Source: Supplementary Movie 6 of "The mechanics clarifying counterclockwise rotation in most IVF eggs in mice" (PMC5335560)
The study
The authors combine films of mouse in vitro fertilization with hydrodynamic computer simulations to ask how the beating tails of sperm bound to the zona pellucida (the egg's outer coat) move the egg, and how a nearby surface affects this.

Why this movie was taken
Eggs normally rest on the dish bottom. Here paraffin oil was injected into the perivitelline space (between egg and zona) so that eggs floated to the upper surface of the medium, with sperm able to beat from the lower side. Eggs and sperm are from ICR mice; cumulus cells were removed with hyaluronidase. Single-panel greyscale transmitted-light view, no fluorescent marker. The paper gives directions as seen from above; whether the image is mirrored is not stated. Frame interval and duration are not stated. The printed scale bar reads 1.0 mm, but it makes the eggs look larger than usual mouse eggs, so treat it with caution.

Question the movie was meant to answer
Do floated eggs with bound sperm move, and if so, how and in which direction?

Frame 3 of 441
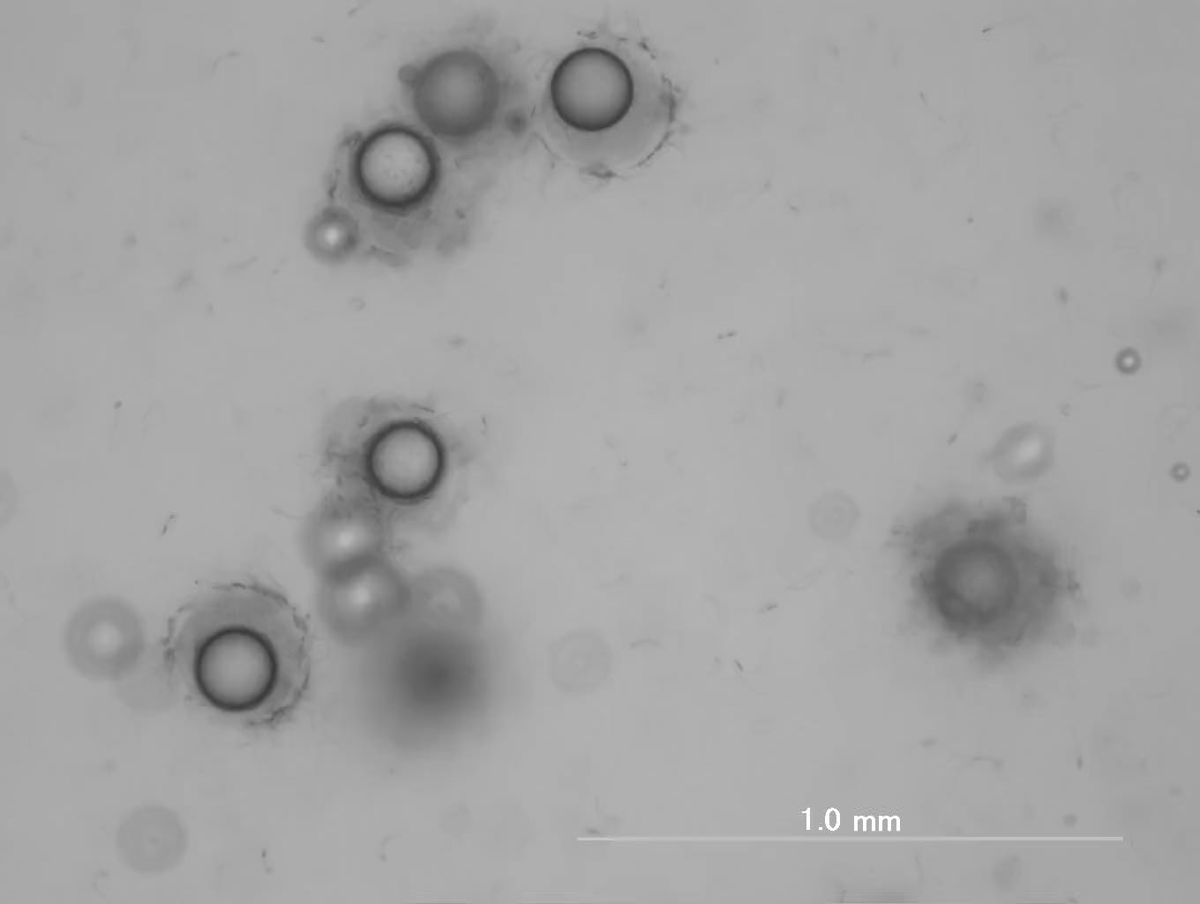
Each unit here is a mouse egg inside its zona pellucida, the glycoprotein coat to which capacitated sperm bind by their heads. Bound sperm keep beating, driven by dynein sliding the flagellar microtubules. Because the head is tethered, the thrust that would propel the cell loads the zona instead. At this scale viscosity dominates, so inertia cannot sustain movement: many tails can cancel one another, or sum to a net force or torque. A nearby boundary alters the flow around the tails and limits where they can beat. Floating the eggs places that boundary above them and frees the lower side, testing whether the surface helps set the direction of any rotation.

Several eggs already carry sperm, whose dark, thin profiles fringe the zona around its rim, while unbound sperm are scattered through the medium. The sharply dark-rimmed spheres, off-centre within these coats, are most likely the injected oil droplets, strongly refractile and giving buoyancy; the egg itself is probably the paler grey body beside or beneath. Blurred, bright-centred spheres are probably stray oil. One isolated egg has a denser shaggy halo, perhaps sperm plus residual cumulus material. A single frame cannot show beating or rotation, but the off-centre droplets offer landmarks for following it.

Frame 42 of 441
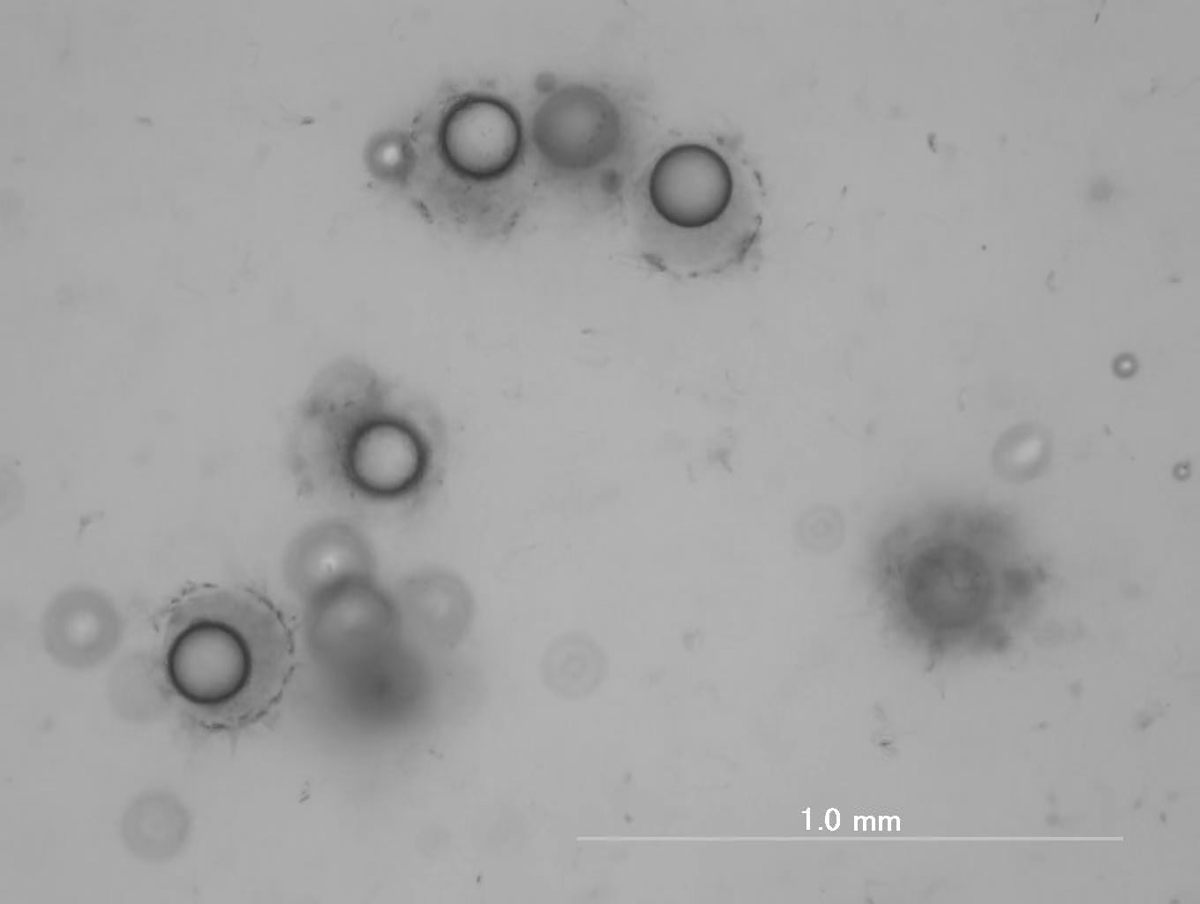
The floated eggs are turning, so their bound sperm do not simply cancel one another. The upper trio moves as one linked raft, wheeling clockwise in the image by roughly a tenth of a turn while travelling toward the shaggy egg. On its first egg, which leads, the sperm clusters along the zona and the oil droplet shift through a similar angle, so the coat itself is rotating rather than the droplet just sliding inside it. In the lowest egg the droplet passes clockwise from below to beside the centre, a turn of nearly 40 degrees shared by its rim sperm. The separate middle egg turns furthest, by roughly 50 to 60 degrees: its pale body and sperm-rich side move clockwise from beside the droplet to above it, though blurring suggests some tilt as well. A lump on the shaggy egg may move the same way, but less clearly.

Small oil drops near the shaggy egg barely move, which argues against stage drift or uniform flow. Probably unevenly distributed tails supply both net push and torque, and contact transmits them through the raft. Two lone eggs turning the same way as the raft hints at a common bias, but individual beats are unresolved and mirroring leaves the true sense open.

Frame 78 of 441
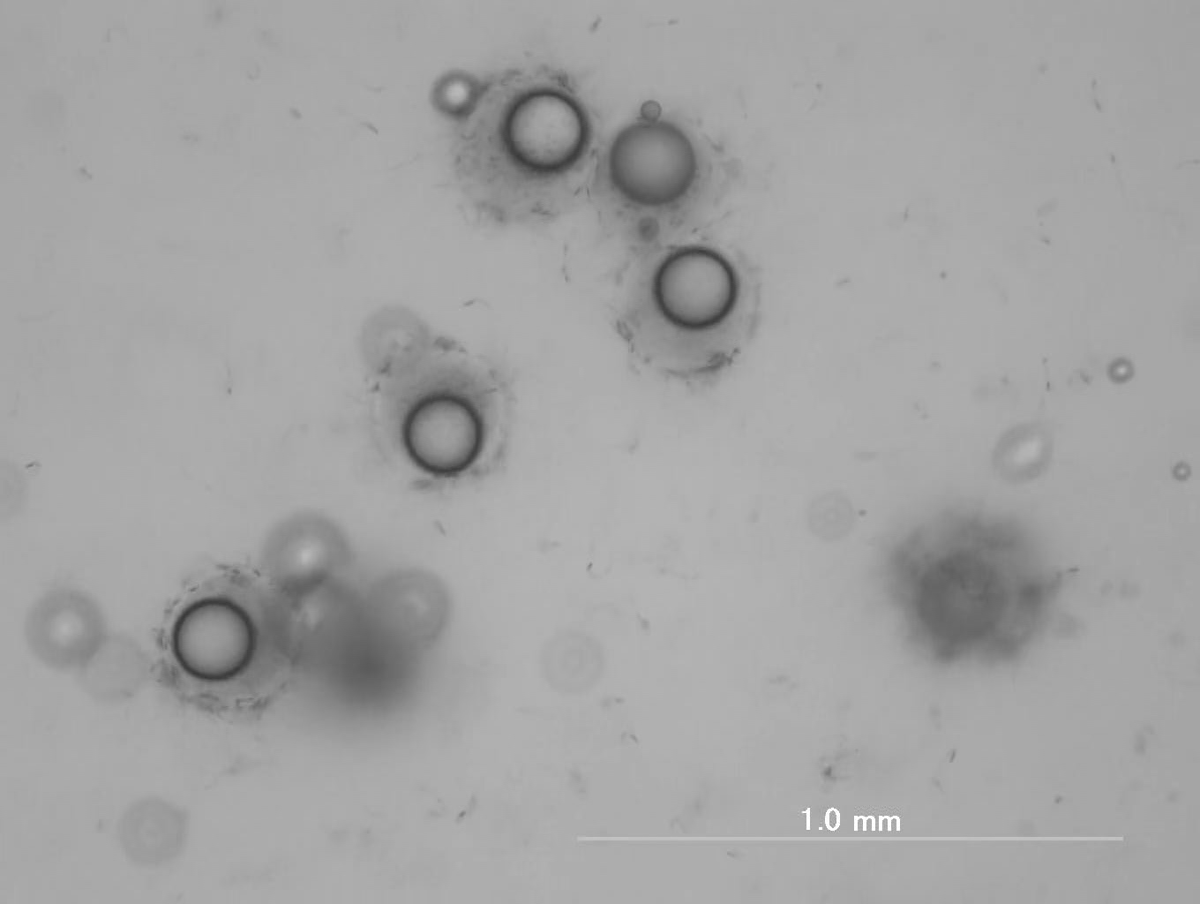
The three linked eggs keep wheeling clockwise in the image, covering roughly another tenth of a turn, so their bound sperm supply a sustained torque. The spacing between the outer droplets hardly changes, and the line between them turns about 33 degrees. The middle droplet does not follow exactly: the line from it to the first droplet swings about 44 degrees and the line to the far one about 23, so the middle egg probably tilts as it comes into focus, or its joins give. Sticky zonae, leftover cumulus matrix or entangled sperm may hold the eggs together. The swing quickens late, with about half occurring in the last third, as might follow from changing tail activity or drag.

Because uneven thrust at one end could swing the whole raft, the separate eggs better test for a shared bias, and both agree with it. The middle egg travels toward the raft while turning roughly 45 to 50 degrees clockwise, its pale body ending above the droplet and its sperm-bearing rim sharpening. The lowest egg's rim sperm move clockwise by perhaps 20 to 35 degrees, less certainly because its droplet comes to lie near the zona's centre. The shaggy egg mainly shifts sideways. Some neighbouring oil drops move the opposite way to these eggs while others barely move, which again argues against uniform drift.

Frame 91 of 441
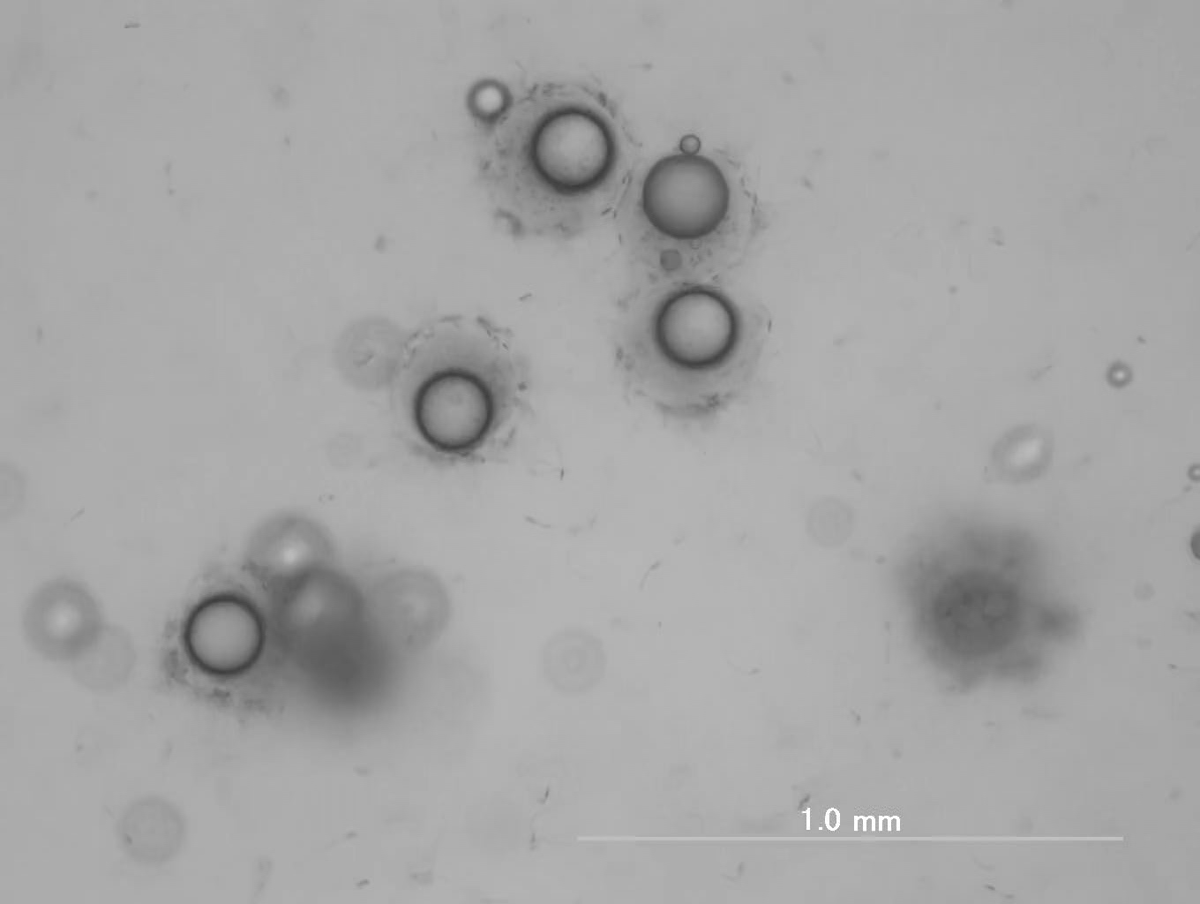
Bound sperm keep driving the raft: it turns another 8 to 9 degrees clockwise in the image while drifting toward the shaggy egg. The recording repeats one image for nearly this whole interval and then jumps, so the turning continued unseen and no pace can be read from it. The far egg's attached oil drop and the middle egg's small droplets turn by about the same amount, as expected if torque turns the eggs themselves. The lines from the raft's middle droplet again differ, by about 14 degrees toward the first egg and 6 toward the far egg, so the raft bends slightly at its middle egg or that egg tilts. A compliant join, such as sticky zonae or entangled sperm, could allow it.

The separate middle egg keeps the same sense. Its sperm clusters and oil droplet shift clockwise about the zona's centre by perhaps 15 to 20 degrees, though changing focus blurs the estimate. It travels away from the lowest egg while the pale oil beside it moves the other way, so bulk flow is an unlikely cause. The shaggy egg shifts slightly, and the lowest shows no clear in-plane turn.

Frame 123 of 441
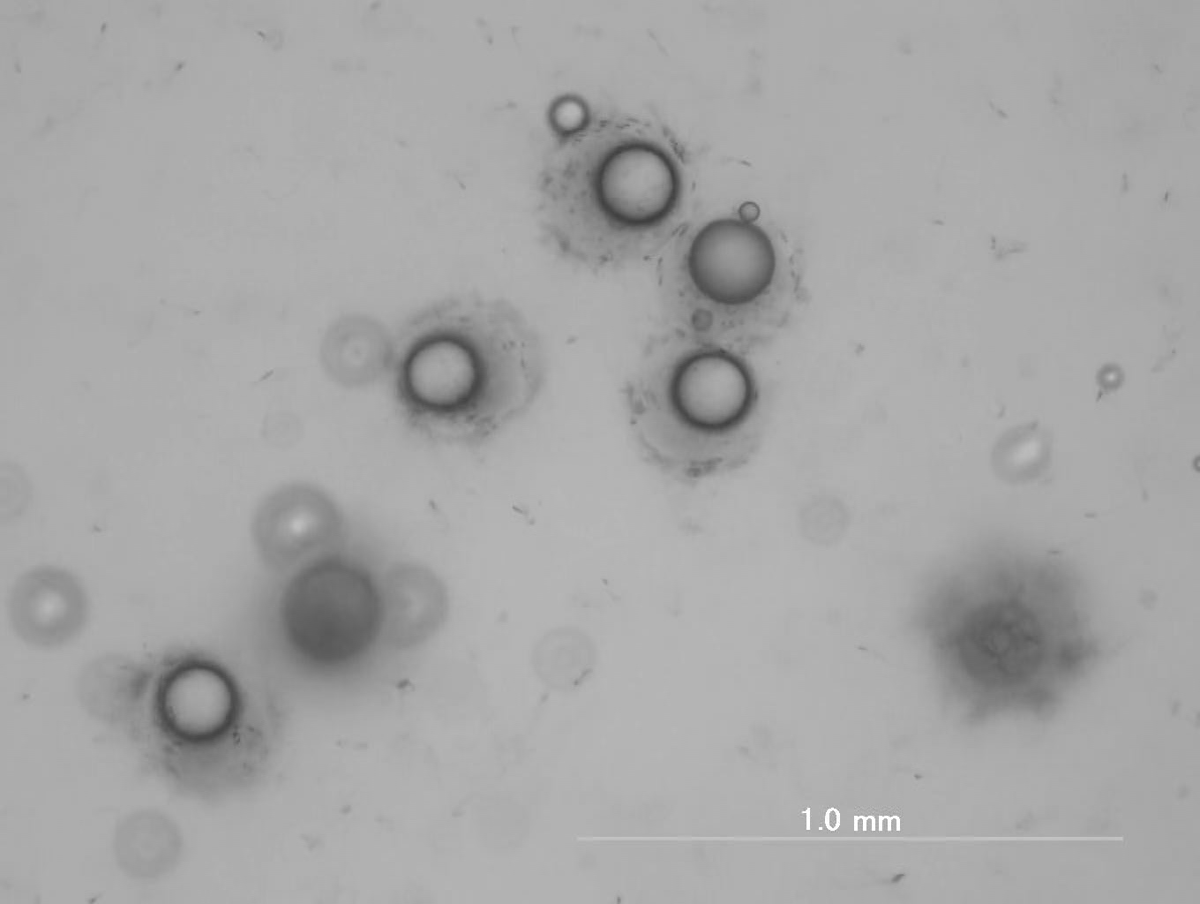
The separate middle egg gives the clearest sign yet that bound sperm can turn a lone egg. Its oil droplet swings clockwise in the image by roughly 60 degrees, from below the zona's centre to beside it, mostly in the second half of the interval. The sperm-fringed zone opposite the droplet moves round the same way, so this is probably whole-egg rotation, though some tilt is likely.

The raft turns about 15 degrees clockwise. All its oil landmarks agree within a degree or two, so the earlier bend has not grown. Its progress is halting: it pauses midway, resumes, then slips back about 3 degrees at the end. Fluctuating tail forces or elastic joins between eggs could explain this.

The lowest egg separates from the neighbouring oil, and a sperm-rich patch on its rim shifts modestly clockwise. The shaggy egg moves without clear rotation. Nearby oil drops hardly move, which weighs against a shared current. A common clockwise bias now looks stronger, but speed varies between eggs, perhaps with sperm number and arrangement.

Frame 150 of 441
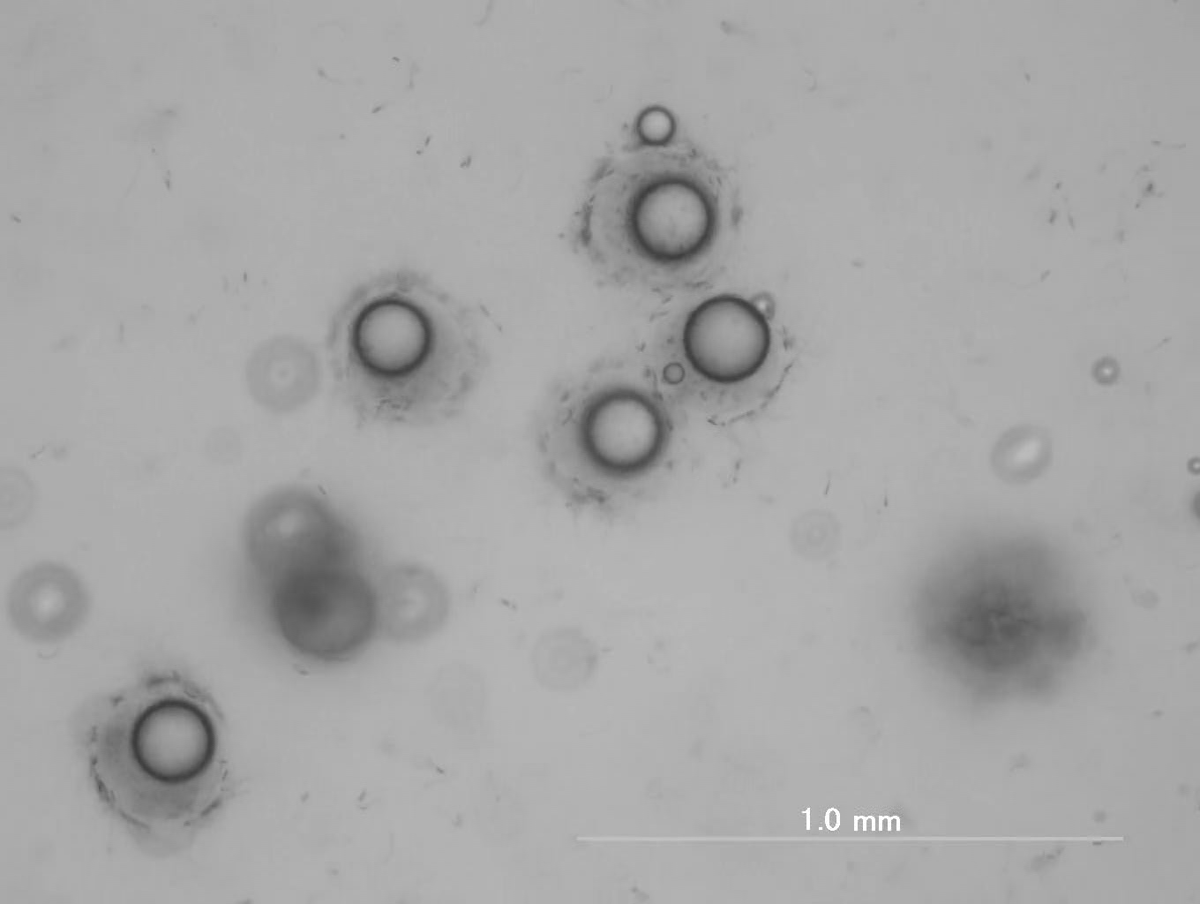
Bound sperm keep turning the raft and both clear lone eggs clockwise in the image. The raft turns about 33 degrees, roughly twice its previous gain, with the fastest stretch early and no reversal. The line from its middle to its first droplet swings about 13 degrees more than the line to its far one, so its joins flex after all, or droplets tilt within individual eggs. Its path also bends away from the shaggy egg, as expected if uneven thrust turns with the eggs.

The lone eggs turn further than the raft. In the lowest egg the droplet passes from one side of the zona's top to the other while the pale egg body moves round below, a turn of roughly 50 degrees, with some tilt. In the separate middle egg the pale body swings clockwise from beside the droplet to below it, by roughly 55 degrees, while the egg moves away from the raft. A single egg with fewer neighbours to drag may simply turn more easily than three joined ones.

The pale drop beside the middle egg now travels with it, so pushing or local flow is possible, but distant drops stay put. The shaggy egg shows no clear rotation; its dense coat may hinder it.

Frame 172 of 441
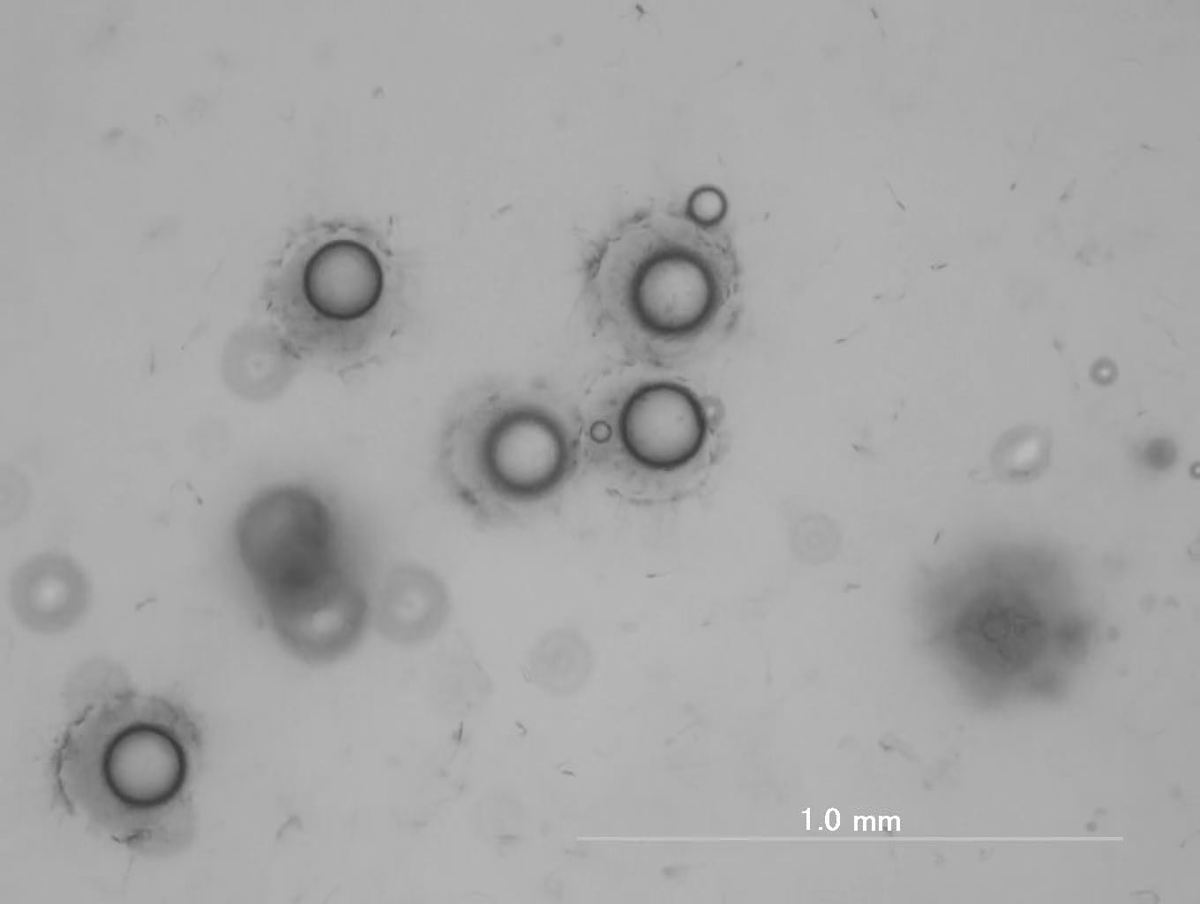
Bound sperm keep the raft turning clockwise in the image, by another 30 degrees, without reversing. The recording freezes and jumps in the second half, so the apparent slowing there is not the raft's: each jump carries it on by several degrees. Its inter-egg lines and attached droplets agree within about 3 degrees, so the earlier flexing did not continue. The joins seem stiff enough to transmit tail forces. The raft no longer nears the shaggy egg but travels toward the defocused dark body, probably because its uneven thrust turns with it.

Both in-focus lone eggs also turn clockwise, and at about the raft's pace. In the lowest, droplet and sperm-rich rim patch move together by roughly 30 degrees, supporting whole-egg rotation. In the middle egg the droplet crosses the zona's top while the pale body swings below, again about 30 degrees, less precisely because the droplet is now near the centre.

The middle egg outruns its pale neighbouring drop, and other drops stay put, against bulk flow. The shaggy egg barely turns. The dark body slides off one bright-centred oil drop and onto the next while both drops keep their places, so it is moving under its own power or being pushed; it is too blurred to show rotation.

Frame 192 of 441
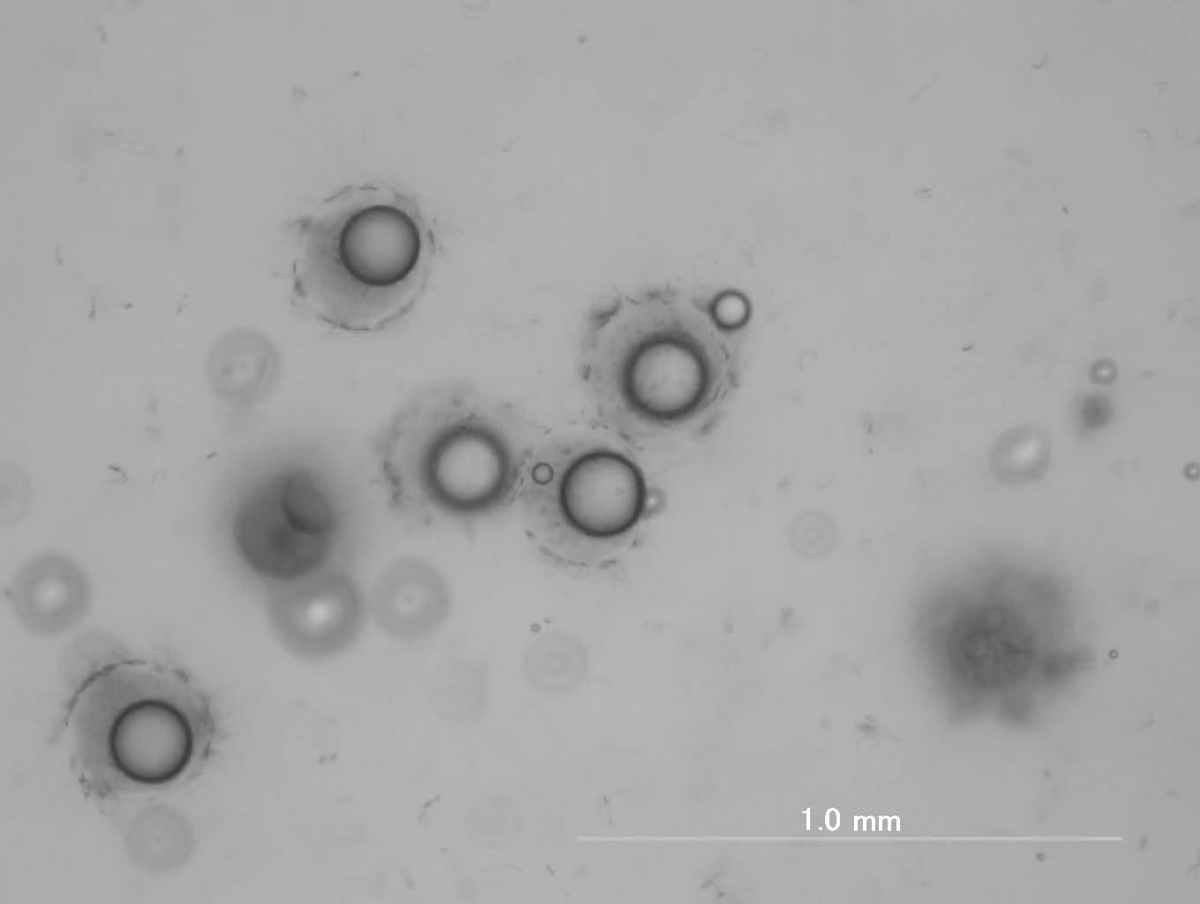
Bound sperm keep the raft turning clockwise in the image by another 22 to 24 degrees. It slows partway and speeds up again, though repeated images around the slow stretch exaggerate it. Its two inter-egg lines and attached droplets agree within about 2 degrees, so the joins still carry tail forces through the raft almost rigidly. It also advances toward the defocused dark body.

The lowest egg gives the cleanest lone-egg test so far: its oil droplet and two sperm-rich rim patches all shift clockwise by roughly 40 to 50 degrees. Zona and contents therefore turn together, which a sliding droplet would not produce. The middle egg turns about 30 degrees, while its lower rim sharpens, suggesting tilt too. Both leave neighbouring pale drops behind, so their own sperm probably propel them.

The shaggy egg's lobes hint at a small clockwise turn. The dark body clears one stray oil drop, which stays put, and now overlaps another. A lens-shaped patch appears within that overlap, perhaps a small droplet carried by the dark body and seen through the oil, so it does not report rotation by itself.

